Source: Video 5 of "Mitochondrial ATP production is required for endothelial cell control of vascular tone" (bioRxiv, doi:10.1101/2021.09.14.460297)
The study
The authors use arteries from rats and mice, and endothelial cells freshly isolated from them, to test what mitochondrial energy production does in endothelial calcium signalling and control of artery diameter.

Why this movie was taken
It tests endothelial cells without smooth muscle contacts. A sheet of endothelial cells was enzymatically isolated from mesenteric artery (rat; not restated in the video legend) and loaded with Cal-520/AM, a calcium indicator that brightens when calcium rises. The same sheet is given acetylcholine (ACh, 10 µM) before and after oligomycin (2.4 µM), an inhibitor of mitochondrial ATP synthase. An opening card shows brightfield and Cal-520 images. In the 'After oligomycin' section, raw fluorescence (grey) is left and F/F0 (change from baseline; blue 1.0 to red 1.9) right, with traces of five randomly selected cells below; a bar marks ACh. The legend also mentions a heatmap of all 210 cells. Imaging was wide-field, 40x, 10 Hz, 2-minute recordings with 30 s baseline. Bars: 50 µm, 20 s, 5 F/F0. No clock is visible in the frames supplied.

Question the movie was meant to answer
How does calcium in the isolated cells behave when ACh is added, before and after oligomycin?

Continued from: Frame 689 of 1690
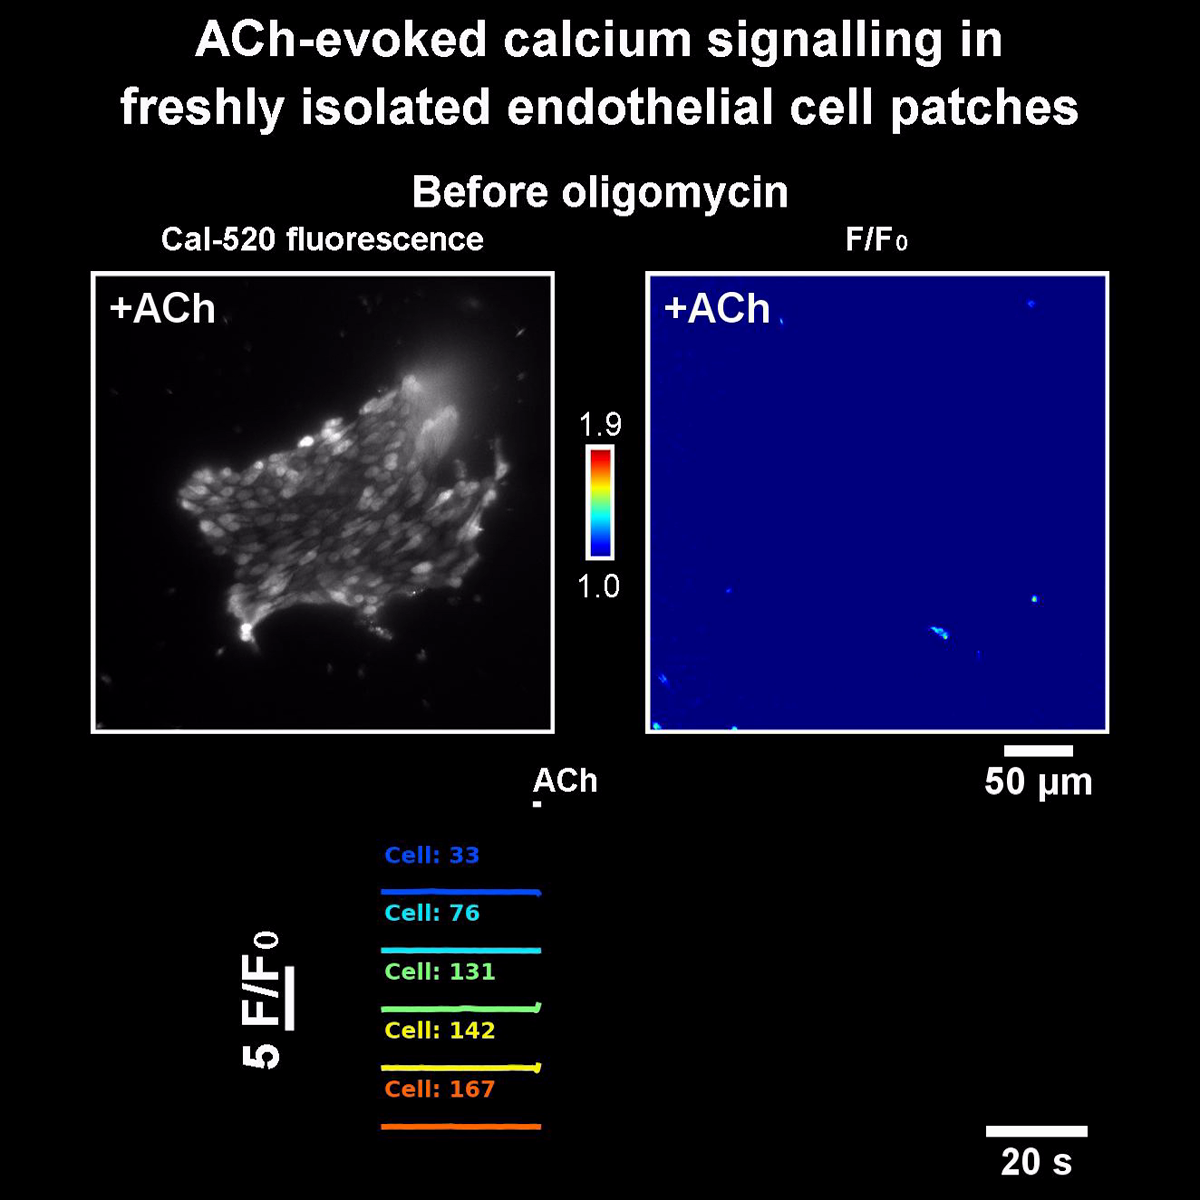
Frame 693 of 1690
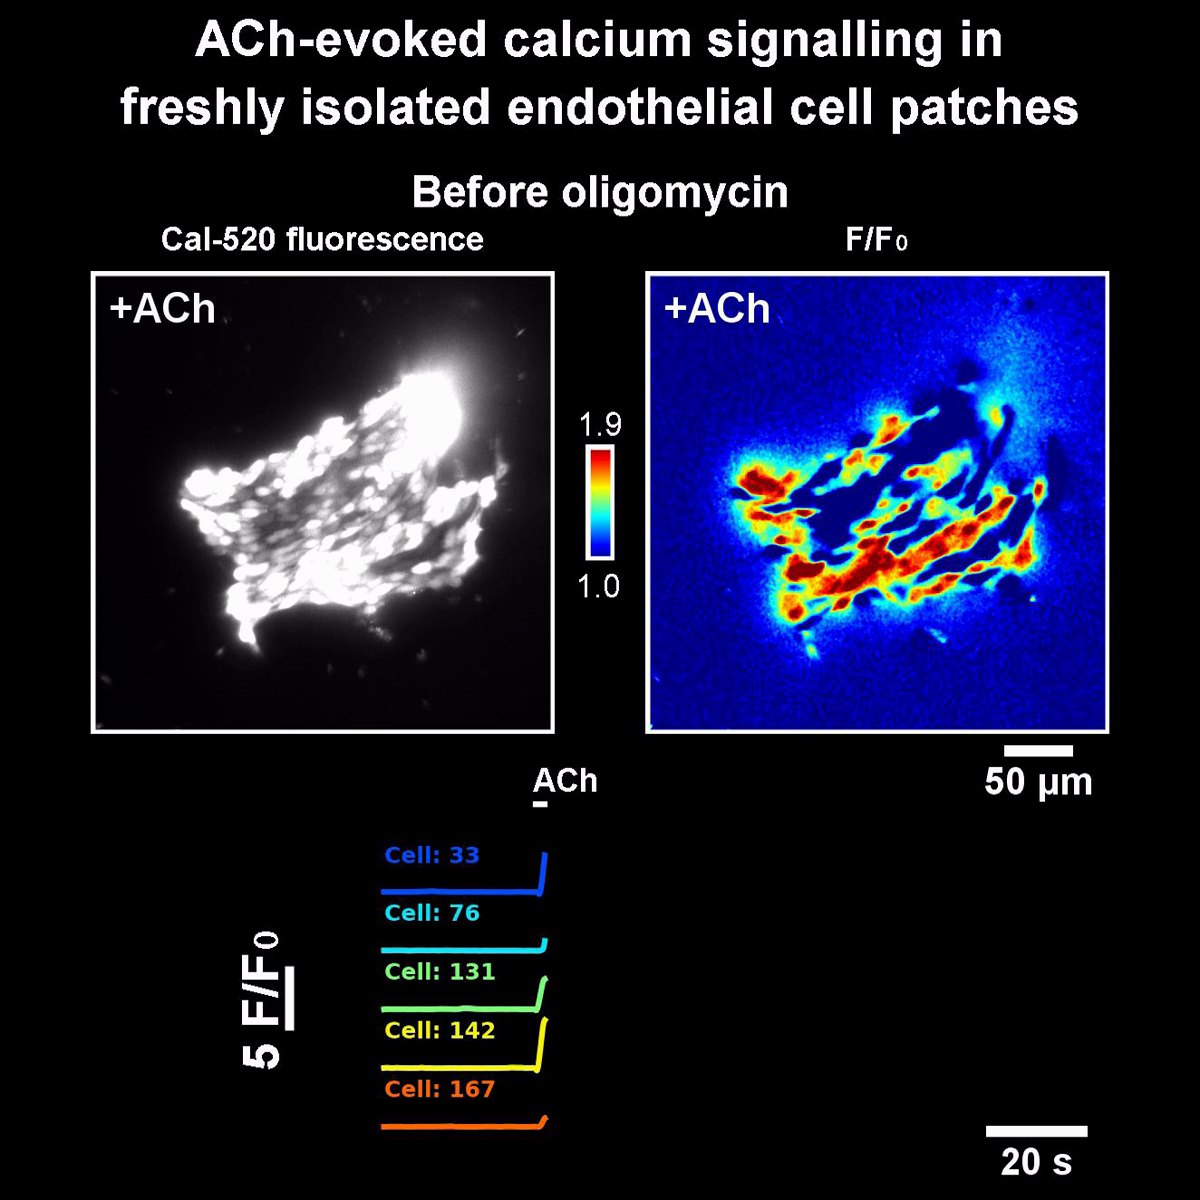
The endothelium now responds to ACh, and calcium rises across nearly the whole sheet within about a second. A few separated cells brighten first, at the margin and inside the sheet, before activity becomes general. That scattered start fits cells with different ACh sensitivities releasing their stores independently, rather than one wave from a single origin; calcium or IP3 passing through gap junctions could still help recruit neighbours. The steep onset is probably IP3-driven release, amplified as calcium further opens IP3 receptors.

All five traced cells rise: 131 and 142 lead and 33 follows steeply, while interior cells 76 and 167 start later and remain smaller so far. The dark strips in F/F0 are not silent cells: in raw Cal-520 they have already risen to about twice their resting brightness, although light from neighbours contributes. They look dark only because the map's reference is itself about twice rest. They are therefore cells partway up the same response.

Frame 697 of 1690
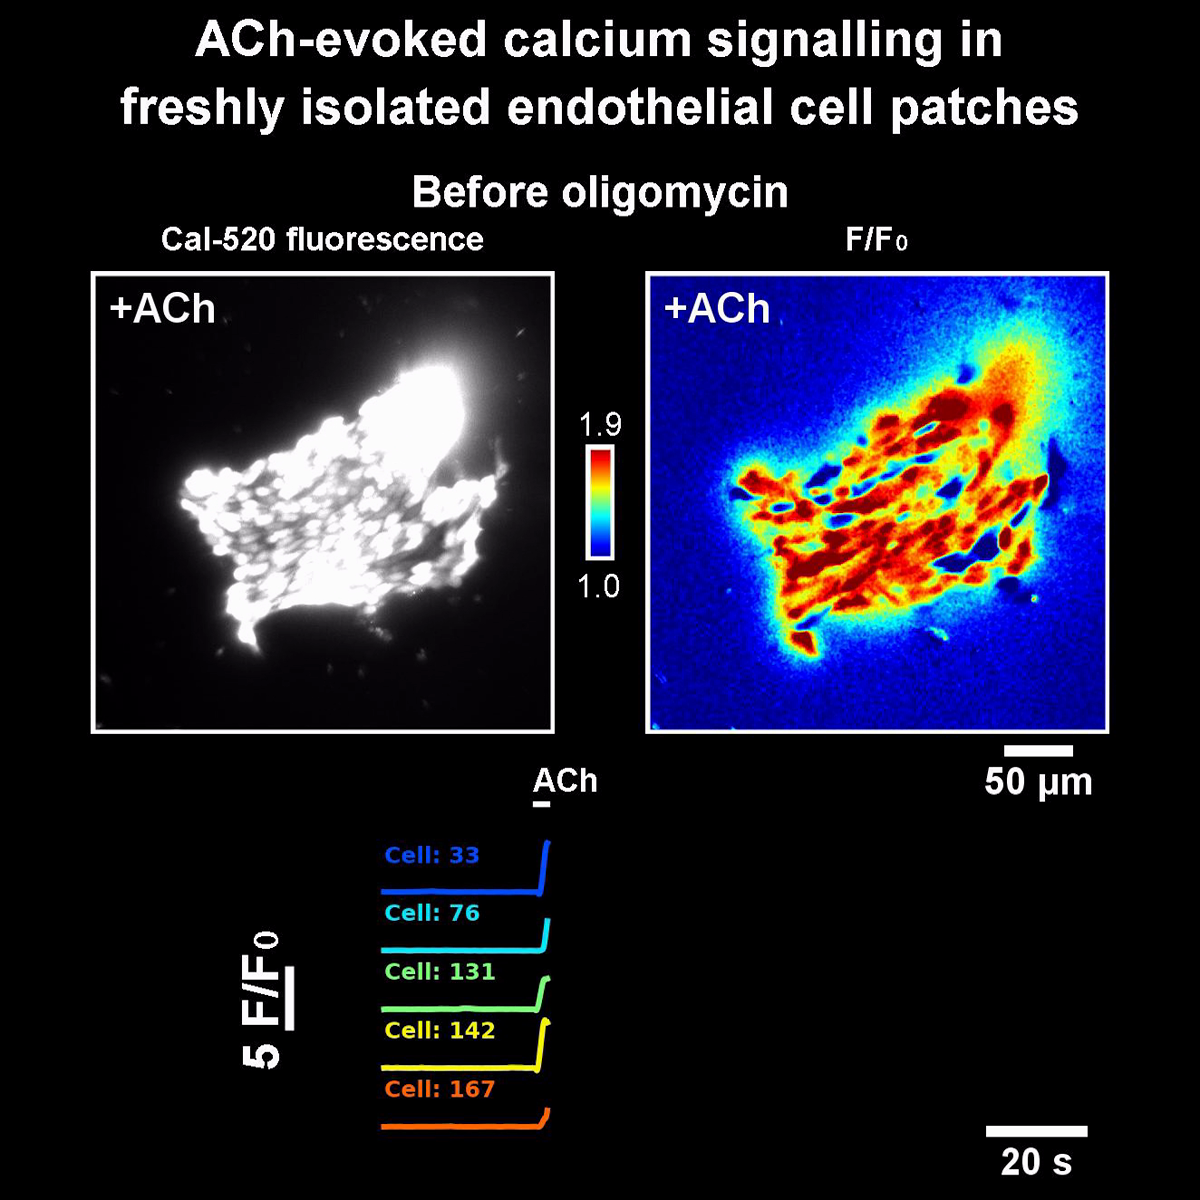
ACh has now driven nearly the whole endothelium to a large response, a little under a second later. A typical cell is near three times its resting Cal-520 brightness, and almost every cell is at least half as bright again as at rest. Most of the dark interior strips and the clumped end have risen above the F/F0 map's high reference, so those cells were late to their full rise rather than silent. They filled in at several places at once, which still favours each cell crossing its own IP3-receptor release threshold, although gap-junction help remains possible.

The traces show staggered phases. Cell 142 has peaked and just begun to turn over and 131 is levelling off, probably as fast store release slows and clearance begins to balance it. Cell 33 has climbed close to its peak, and interior cell 76 has risen steeply past 131, so a late start did not mean a weak response; 167 remains smallest. The response therefore does not require smooth muscle contact. The remaining dark patches, mainly near one margin, have roughly doubled in raw Cal-520 and are still below their full rise. The glow beyond the clump is probably out-of-focus light from responding cells.

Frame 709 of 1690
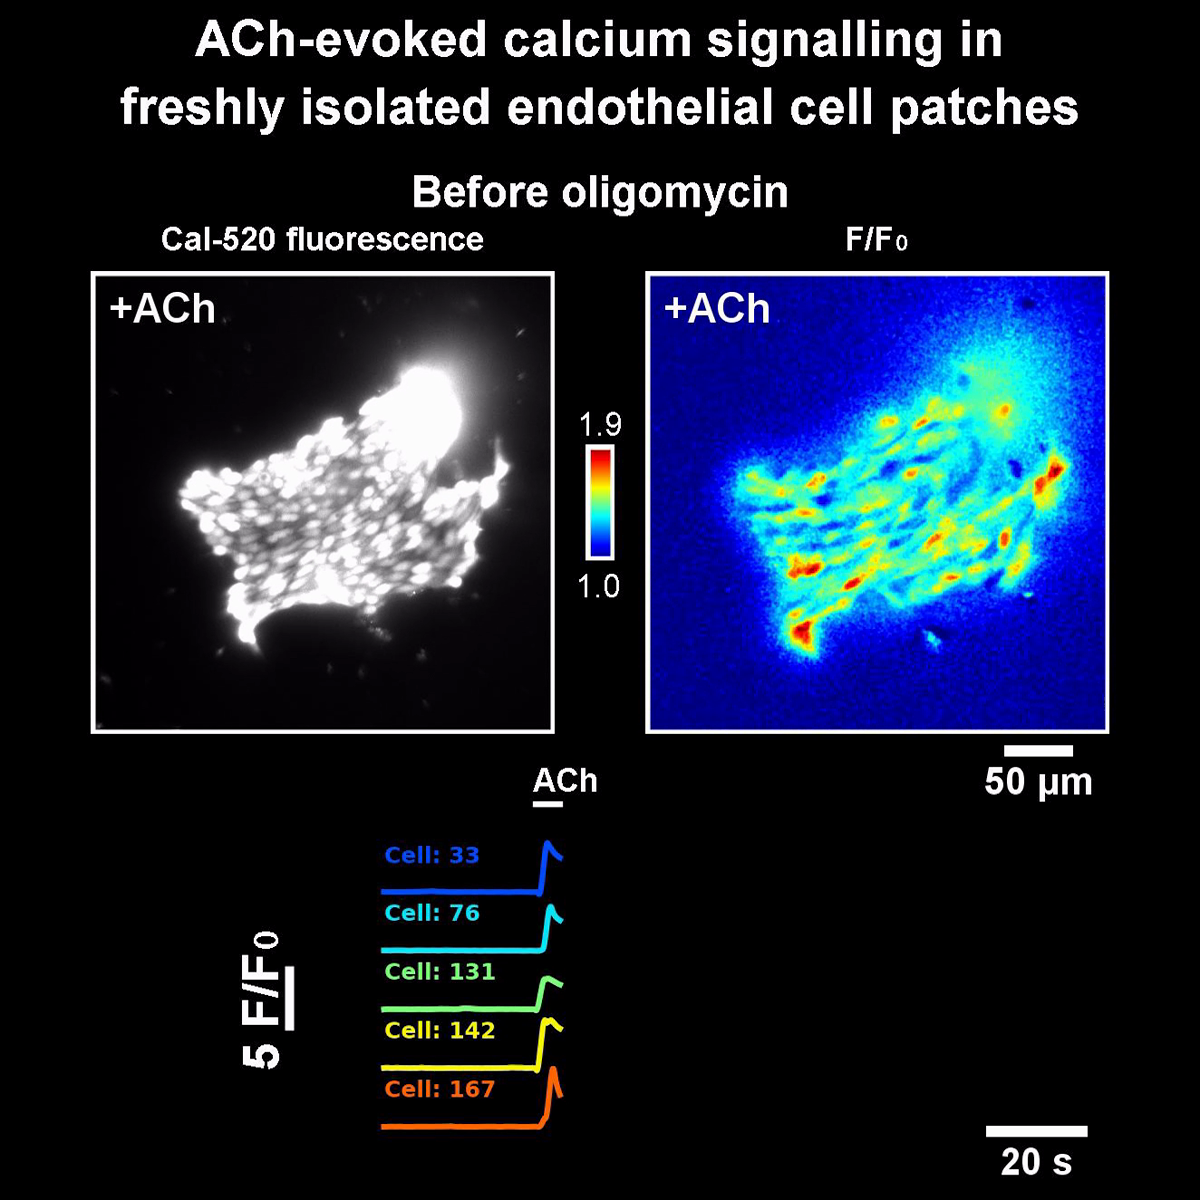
The endothelium has passed its calcium peak and is lowering calcium again, although the ACh bar is still running. Over about 2.5 s, the F/F0 rise fades across most of the sheet without returning to baseline. The decline therefore does not come from removing ACh. More likely, stores are partly emptied, high calcium is closing IP3 receptors, and ATP-driven pumps are catching up; calcium entry may help sustain what remains.

Late cells first completed the recruitment: the large dark interior patch near one margin filled and became strongly active while early responders were already fading, so most dark patches were late cells, not gaps. Cell 167, earlier the smallest, rose to the tallest peak and is now falling fast, whereas 131 declines gently from the lowest. Start time thus does not predict size. Cells at two free corners and a few inside stay high longest, perhaps through slower clearance or continued release. The map and trace scales do not match numerically, so timing is the safer comparison.

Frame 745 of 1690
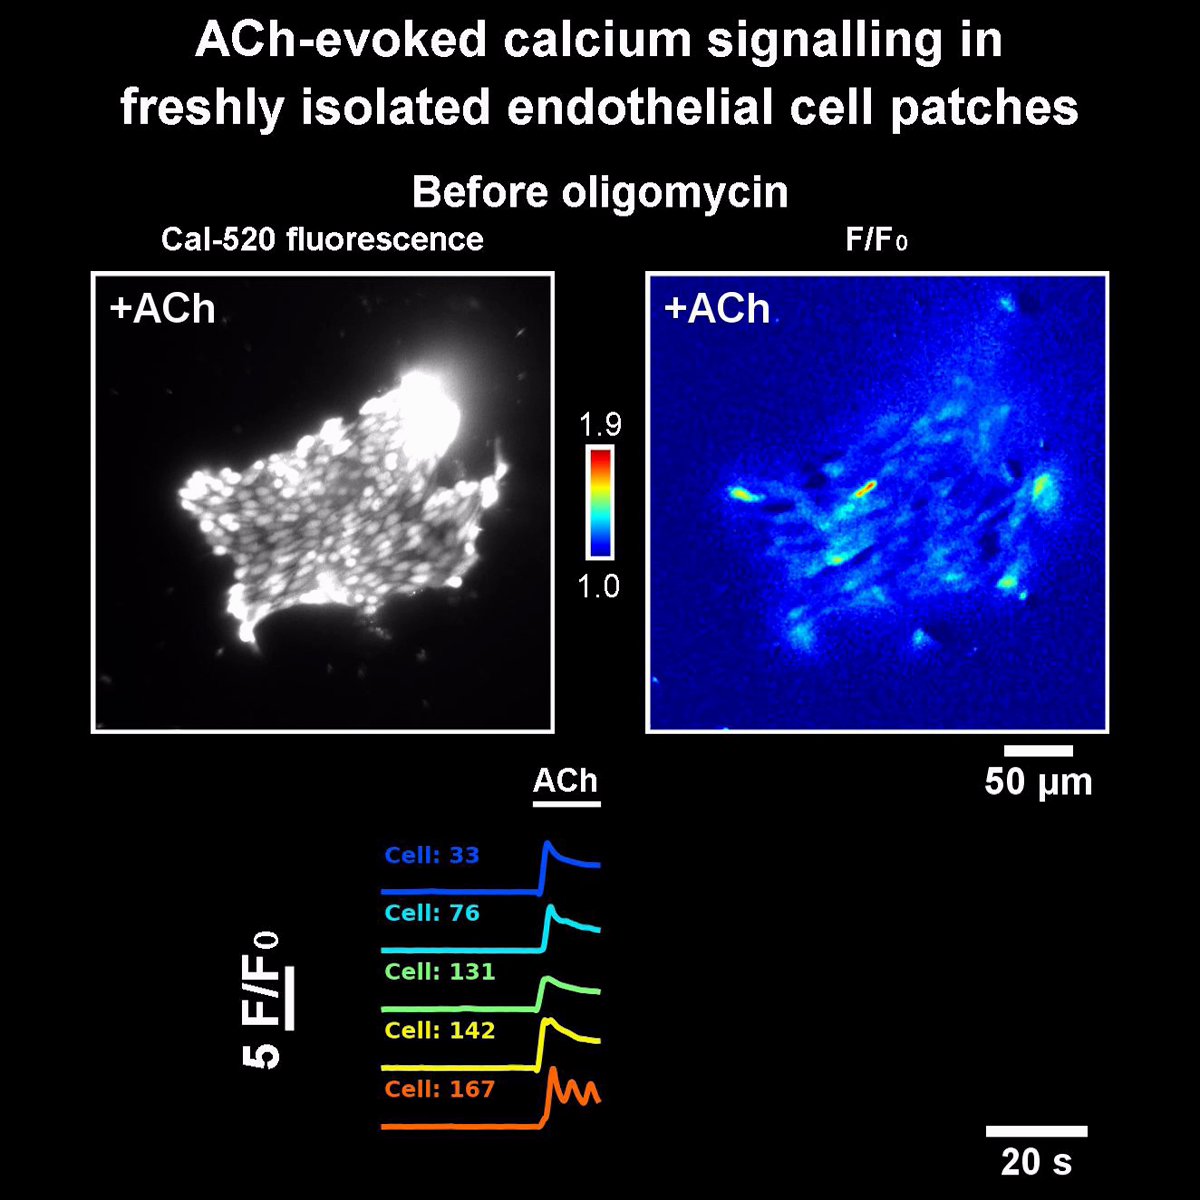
The endothelium has moved from one shared calcium surge to a lower, sustained signal on which individual cells fire again, with ACh still present. Over about 7.5 s, the general F/F0 rise keeps fading while scattered cells flare briefly at different times. A pair of interior cells and a tip cell brighten, fade and return roughly 4 s later, close to cell 167's rhythm of three peaks, the later two smaller than the first. The lower free-corner cell also dimmed and flared again, so repeated release explains it better than the slow clearance I suggested.

Each cycle probably reflects IP3-receptor release, receptor inactivation, then ATP-driven pumping that partly refills the store. Most of these cells do not fire together, which suggests cell-by-cell oscillators, only weakly coupled if at all. Cells 33, 76, 131 and 142 instead decay smoothly to around half their peaks, probably held up by calcium entry or continuing release. The map looks closer to baseline than these traces because its reference is about twice rest; a typical cell is still some two and a half times its resting Cal-520 brightness, so the plateau is large.

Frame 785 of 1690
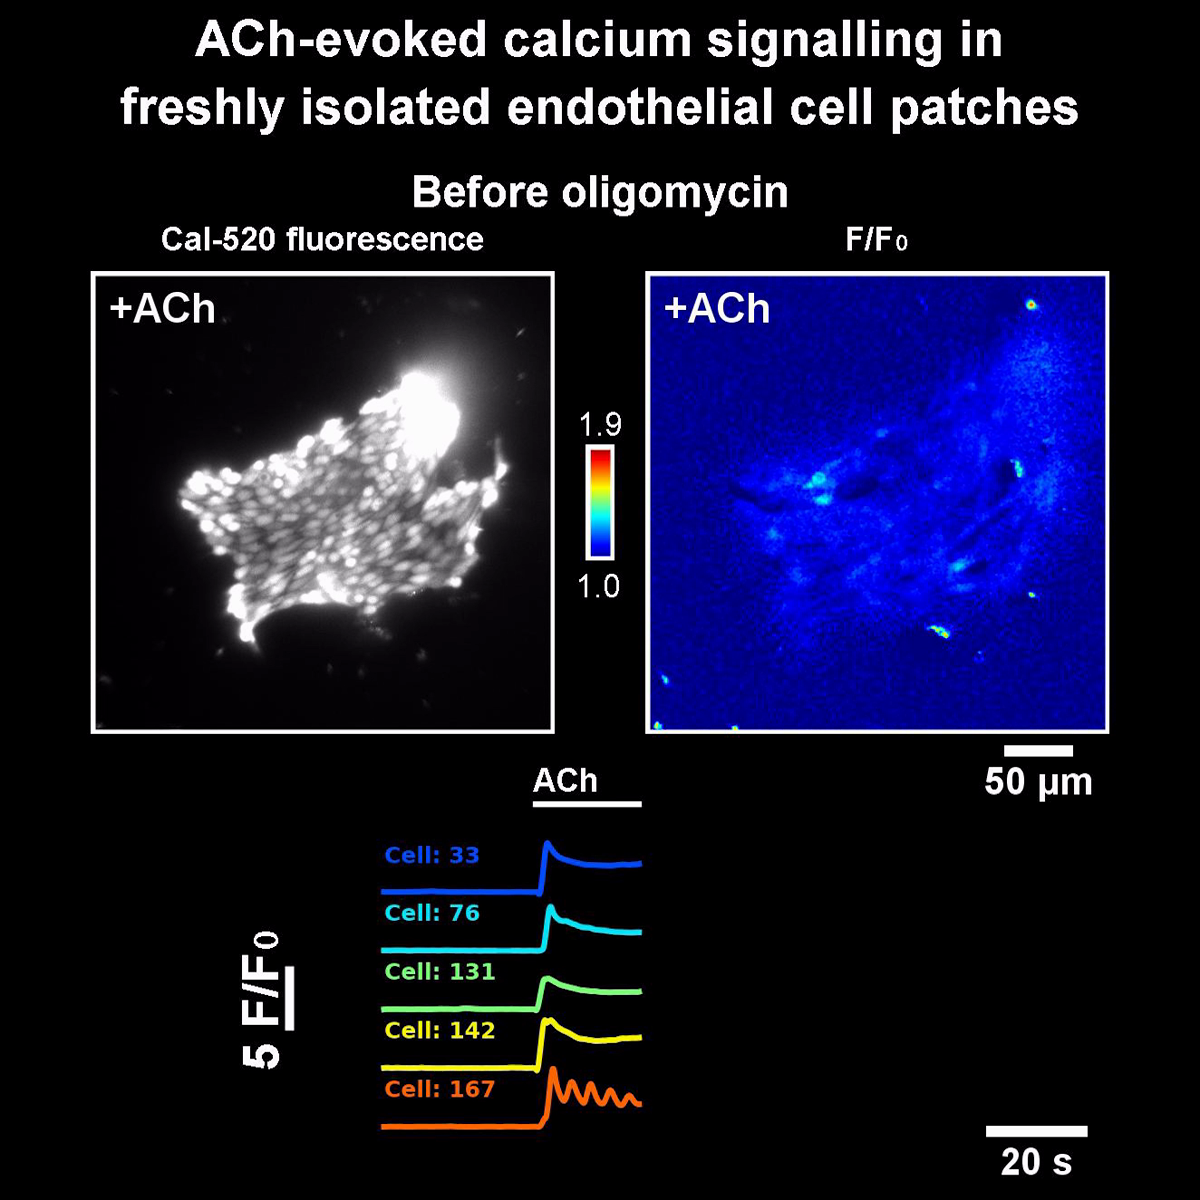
The endothelium has settled into a sustained response to ACh in which single cells keep firing, but fewer are active at once: flares fall from about six per second to three across the sheet. The cells that go on firing do so on their own clocks. One interior cell near the tip fires about every 4 s, while a neighbour at the near margin and a cell toward the opposite margin keep cycling about every 5 s with little loss of size. One of the interior pair noted earlier also fires again. Cell 167 adds two more peaks, keeping its period near 4 s while each peak and the level beneath it shrink. A steady rhythm with falling amplitude suggests that its release and reuptake still cycle at the same pace, but each cycle mobilises less calcium, perhaps because the store refills incompletely.

Cells 33, 131 and 142 have stopped declining, and 142 creeps upward, so entry or continuing release probably now balances ATP-driven clearance. The F/F0 map nevertheless fades almost to its floor. That is a matter of its high reference, not of recovery: raw Cal-520 is still more than twice its resting brightness.

